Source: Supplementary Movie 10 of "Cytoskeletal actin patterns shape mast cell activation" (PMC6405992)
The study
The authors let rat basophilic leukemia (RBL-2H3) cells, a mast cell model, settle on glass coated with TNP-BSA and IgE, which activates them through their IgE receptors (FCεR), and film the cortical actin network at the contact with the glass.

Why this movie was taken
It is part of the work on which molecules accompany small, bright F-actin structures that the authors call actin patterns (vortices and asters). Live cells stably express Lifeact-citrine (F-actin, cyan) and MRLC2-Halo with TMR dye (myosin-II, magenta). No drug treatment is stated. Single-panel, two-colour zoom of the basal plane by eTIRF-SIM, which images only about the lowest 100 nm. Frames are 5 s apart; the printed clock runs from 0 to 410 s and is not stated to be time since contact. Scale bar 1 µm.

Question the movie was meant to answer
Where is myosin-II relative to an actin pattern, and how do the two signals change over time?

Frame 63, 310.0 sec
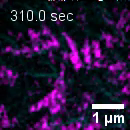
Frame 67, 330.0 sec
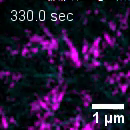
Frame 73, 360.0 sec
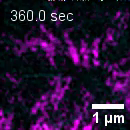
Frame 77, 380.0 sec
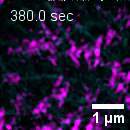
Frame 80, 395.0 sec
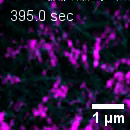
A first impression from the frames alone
The three-stripe myosin array may belong to a longer periodic row with one weakly filled position. Frames: by eye on the enlarged views, a shorter myosin strand sits about 0.65-0.7 µm from the inner stripe on the side facing the upper-flank group. It stays there at 325, 335, 385 and 395 s, while the three stripes are about 0.35 µm apart. That distance is close to two periods. The thin, intermittent myosin line from the lower cluster (310, 325-335 s) lies roughly in the empty position between them, mostly lower down. Inference: stacked minifilaments could extend as a one-dimensional lattice of about five positions, one filled only briefly. The notes treat the thin line, the upper-flank strand and the stripes as separate objects. Few lines are present, so chance spacing is a serious alternative.

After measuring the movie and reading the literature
A five-place myosin row is not supported
Three evenly spaced myosin stripes and a nearby strand are really there in this one mast cell, but nothing shows that the strand belongs to the same row: the lines fan apart, the strand formed separately, and other striped places in the cell show no preferred two-step gap.

The claim rests on one array in one cell. A second cell, head/tail labels and raw SIM data are unavailable, so chance can be made likely but not proved.

What is seen: from about frame 57 three myosin stripes stand 0.33-0.36 µm apart, and a shorter strand lies 0.69-0.74 µm from the inner one. Over y 46-62 the mean distance is 1.98-2.17 stripe periods. The reader's estimate by eye was good.

What does not follow is a five-place row. The lines fan (18°, 14°, -6°, 0°), so the ratio runs from 1.1 at the top to 2.6 at y 62-66. Frame by frame, a peak sits near site 2 in 41% of 87 fits but near the off-lattice 2.5 place in 36%. The middle member appears within the stripe band in 3 of 18 frames; it is mostly a line below the stripes in frames 64-72.

Origins differ too. The stripes form when two myosin blobs reorganise (frames 48-57). The strand forms at frames 50-53, joined to the upper-flank group and moving away from the array.

The wider movie of the same cell is the control. At 19 unique triplet places, 2 of 13 next lines after an empty site lie near two periods (3.7 expected if flat); with a looser threshold, 7 of 33 (9.4 expected). The broader test also shows no excess, though it recovers implanted rows. These counts exclude a common rule, not a rare row. Movie 11 proved to be the same cell and gave no usable case.

Three results go against my reading. The mean ratio persists for over 100 s. In the upper band the strand moves with the inner and outer stripes even after image jitter is removed (r 0.53, 0.44), although in the lower band it does not. And faint actin is brighter at the five proposed places than between them in frames 57-81; 9% of random places did as well for frames 64-81, and before frame 57 the actin was out of phase. This leaves a shared scaffold or lattice possible.

A SIM artefact is unlikely for the stripes (no 350 nm spectral peak). Aligned myosin stacks are established (PMC11335295) and minifilaments are about 300 nm long, so the stripes need no new principle; the cause of their spacing is untested. The source text and figures checked describe neither stripes nor spacing.

Verdict: average geometry right, five-place lattice unsupported.

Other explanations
1. True five-place lattice with one weak site: about 10%. For: mean ratio; actin contrast. Against: no preference elsewhere, fanning, separate origin, weak site 1 in the stripe band in only 3 of 18 frames.
2. Shared actin scaffold (old aster arms) placing all lines: about 10%. For: actin contrast in phase with the sites, about 1-in-11 by chance, and the sites were chosen beforehand from myosin. Against: earlier frames 25-45 and 46-56 are out of phase, so old arms did not prefigure the row. Pixel leakage from myosin looks small (actin 13.5 to 15.3 across myosin levels) but may add.
3. SIM artefact for the stripes: under 5%. They tilt, split and move, with no 350 nm spectral peak; raw data absent.
Separate question, compatible with all: the 0.35 µm step may be minifilament length (about 300 nm) between labelled head rows. Untested. Spacings near 0.35 µm are also common in phase-scrambled images, so the step itself may be ordinary texture.

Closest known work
Nearest opened: PMC11335295 (review): NM2 filaments split, concatenate and stack, with sarcomere-like registry perpendicular to actin bundles, in various cell types. Same: aligned myosin stacks and splitting. Different: no vacant-site row in passages read, not a mast cell. What would be left as new is only the vacant-place row, which is unsupported.
PMC7365473 (opened): minifilaments about 300 nm; cites stacking and long-range attraction; theory.
PMC11335285 (opened): stacks by expansion and concatenation, SIM head/tail labels, stress fibres.
Tried, not readable: PMC4108432, PMC4850034, PMC6731391, PMC5308804, PMC6347125. Hu 2017 (Nat Cell Biol), the likely direct precedent, was not opened.

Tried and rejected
Autocorrelation: peaks near 11 and 23 px only restate four lines. Motion: jitter removal left mixed correlations, and it overturned my earlier idea that jitter explains the upper-band correlation. Positions left (x about 36) and right (x about 106) were intermittent in the stripe band. Actin as an early template: out of phase in frames 25-56. Movie 11 as a second sample: same cell, one triplet.

